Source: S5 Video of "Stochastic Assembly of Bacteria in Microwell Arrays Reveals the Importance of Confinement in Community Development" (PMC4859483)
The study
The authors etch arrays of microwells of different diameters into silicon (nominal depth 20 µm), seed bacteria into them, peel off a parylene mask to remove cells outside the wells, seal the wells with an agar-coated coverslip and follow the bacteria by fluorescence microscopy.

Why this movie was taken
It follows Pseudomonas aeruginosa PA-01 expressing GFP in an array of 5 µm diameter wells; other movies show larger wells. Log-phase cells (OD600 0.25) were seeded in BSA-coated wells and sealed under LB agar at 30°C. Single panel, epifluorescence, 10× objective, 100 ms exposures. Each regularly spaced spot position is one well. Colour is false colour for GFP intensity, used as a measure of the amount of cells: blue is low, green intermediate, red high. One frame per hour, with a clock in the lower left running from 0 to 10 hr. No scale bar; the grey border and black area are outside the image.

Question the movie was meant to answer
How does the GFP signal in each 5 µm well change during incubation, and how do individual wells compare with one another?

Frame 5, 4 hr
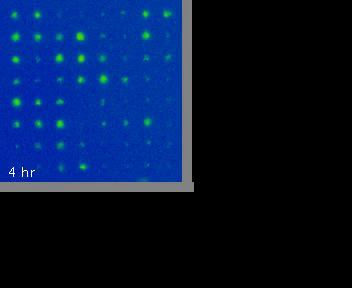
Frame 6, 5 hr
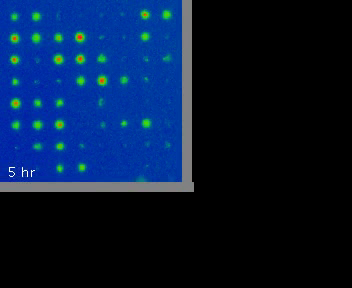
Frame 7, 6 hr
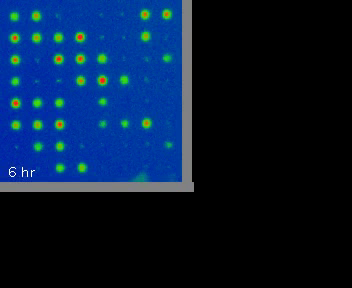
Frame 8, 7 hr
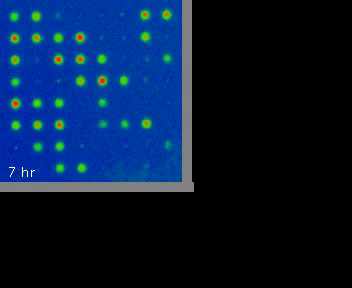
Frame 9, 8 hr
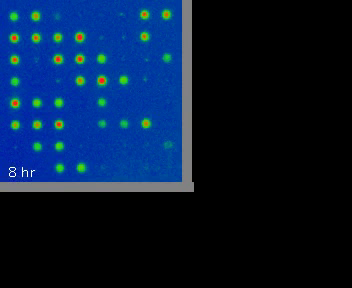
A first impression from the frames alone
Growth and failure fall in bands along one diagonal, so well fates may not be independent. Seen: at 10 hr the growing wells form runs such as third-fourth-fifth of row three, fourth-fifth-sixth of row four and fifth-sixth-seventh of row six. A failed band runs from the middle of row one (wells 3-6) through row two (5-6) and row three (6-7) to the right of row four (7-8). By my count, with the dim last wells of rows three and seven scored as growing and the two clock-hidden wells left out, neighbours one step down and right share the same fate in 34 of 48 pairs. Those one step down and left do so in 17 of 47. Inference: random founder number alone should not have a direction. A directional process could set viability or sealing, such as the peel direction of the mask, a drying front, a wedge or crease in the agar, or a liquid film. Caution: the test was chosen after seeing the map and comes from one array.

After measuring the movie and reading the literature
Diagonal growth pattern in one array, not repeated
In one array of 64 small wells, bacteria in wells one step down-right of each other shared growth or death in 35 of 49 pairs against 17 of 49 down-left, but the pattern was picked out by eye and is absent in both other arrays that could be tested, so the direction is most likely chance.

P. aeruginosa in a 5 µm well either multiplies or fades. Does the map of winners and losers have a direction? Two limits come first: the peel, rinse and lid directions are unrecorded, and no second 5 µm time-lapse exists, so no cause can be tested.

The counts are right for this one array. At 10 hr, 33 of 62 readable wells had grown, with the same fate in 34 of 48 down-right and 17 of 47 down-left pairs. Fig 5B shows that the two wells behind the clock failed. All 64 wells give 35 of 49 and 17 of 49, p = 0.0006 by shuffling. The contrast holds from 6 to 10 hr but fades to p = 0.12 as dim growers are left out. 'Bands' says too much: two or three wells along the diagonal the excess is no longer significant, and the longest run, 6 wells, is not unusual.

The fair test is an array nobody had picked, and the contrast appears in 0 of 2. In S4 Fig's 256-well 5 µm array the diagonals agree in 123 and 128 of 225 pairs; in its 64-well 10 µm array, in 30 and 29 of 49. Simulated 256-well maps with just over half the movie's contrast crossed the cut-off in 15 of 15 runs, against 7% with no effect. I transcribed the S4 maps by eye, they were read at 24 hr, and they cannot exclude a mishap confined to the movie's array.

Some results go against pure chance. The contrast survives correction over a mirror family (p = 0.005) and removal of smooth trends. The movie's array also clusters without direction (p = 0.03-0.04, stronger among brighter wells, p = 0.0003-0.0006), and the 10 µm array leans vertical (z 1.98). Growth falls from left to right (p 0.005-0.02), and that trend accounts for the horizontal and vertical clustering of fates. So these fates may not be fully independent, but that is separate from a diagonal.

The paper already reports spatial correlations in seeding and blames drying before the mask is peeled, and links dehydration to viability. It does not test fate by position. A later study on similar wells found enhanced-growth positions that appeared random, with slight cross-talk.

Verdict: direction by chance about 65%, drying or peel about 25%, sealing or cross-talk about 10%. Seen: a one-step contrast in 1 of 3 arrays. Untested: any mechanism.

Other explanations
(1) Drying front, residual rinse film or mask peel setting viability by location: about 25%. For: the paper blames drying before lift-off for spatial correlations in seeding over ~2 mm2 and links less dehydration to viability; left-right gradient (p 0.005-0.019) and non-directional clustering in this array. After fitting the linear trend, horizontal and vertical z fall to 0.6 and 0.1. Against: the same fit leaves the diagonal contrast; its reach is one well; no clustering in the S4 5 µm array, and only a vertical tendency in the 10 µm array (38/56, z 1.98; four-direction p 0.07). Cause untested.
(2) Uneven agar sealing (wedge, crease, film): about 8%. For: a faint patch enters at the lower edge at about 4-7 hr. Against: no crease visible; sealing was not measured.
(3) Cross-talk between wells: about 2%. Horizontal and vertical neighbours, which are closer, agree less (z 1.45, 1.18) than down-right ones, and cross-talk has no reason to prefer one diagonal. Not directly tested.
(4) Founder number: 0 hr GFP hardly predicts fate here (AUC 0.54, p 0.57) and has no diagonal contrast (p 0.88). Fig 6 does show a dependence over 840 wells, so founder number can matter without giving a direction.
(5) Display or drift artefact: unlikely; fates are bimodal, stable over 6-10 hr and match Fig 5B, which comes from the same recording and so is not independent.

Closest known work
Nearest opened: PMC4859483 (source): same platform and this array; reports spatial correlations of seeding from drying, over larger areas; does not examine growth fate by direction.
PMC7813777 (opened by keyword): later parylene-peel microwells; enhanced-growth locations 'appeared random', 2% of neighbours shared the phenotype; no direction tested.
PMC5808251 (opened by keyword): same type of wells; mentions slight drying and rinsing as influences on seeding; no between-well analysis.
PMC6824842 (opened by keyword): survival after drying rises with microdroplet size; possible mechanism only.
PMC10604075 (abstract only): edge effect in arrayed colonies. PMC5608264 (platform protocol) could not be opened.
Left as new: only a diagonal contrast in fate in 1 of 3 arrays, without a tested cause; too weak to claim.

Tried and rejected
Smooth gradient as the cause of the diagonal contrast: fits with row, column, quadratic terms and initial signal leave it. S4 Fig array being the movie's array: best 8x8 overlap 0.67, chance mean 0.67. Diagonal order in 0 hr signal, 4 hr signal among growers, or final level among growers: none. Long bands: none at lags 2-3; isolated high z of 3.0 at offsets (2,-3) and (3,-2) have no simple physical reading. 20 µm movies as replicates: no mixed fates. Leaving out the six faint S4 5 µm wells, or adding one faint 10 µm well, does not change the result.

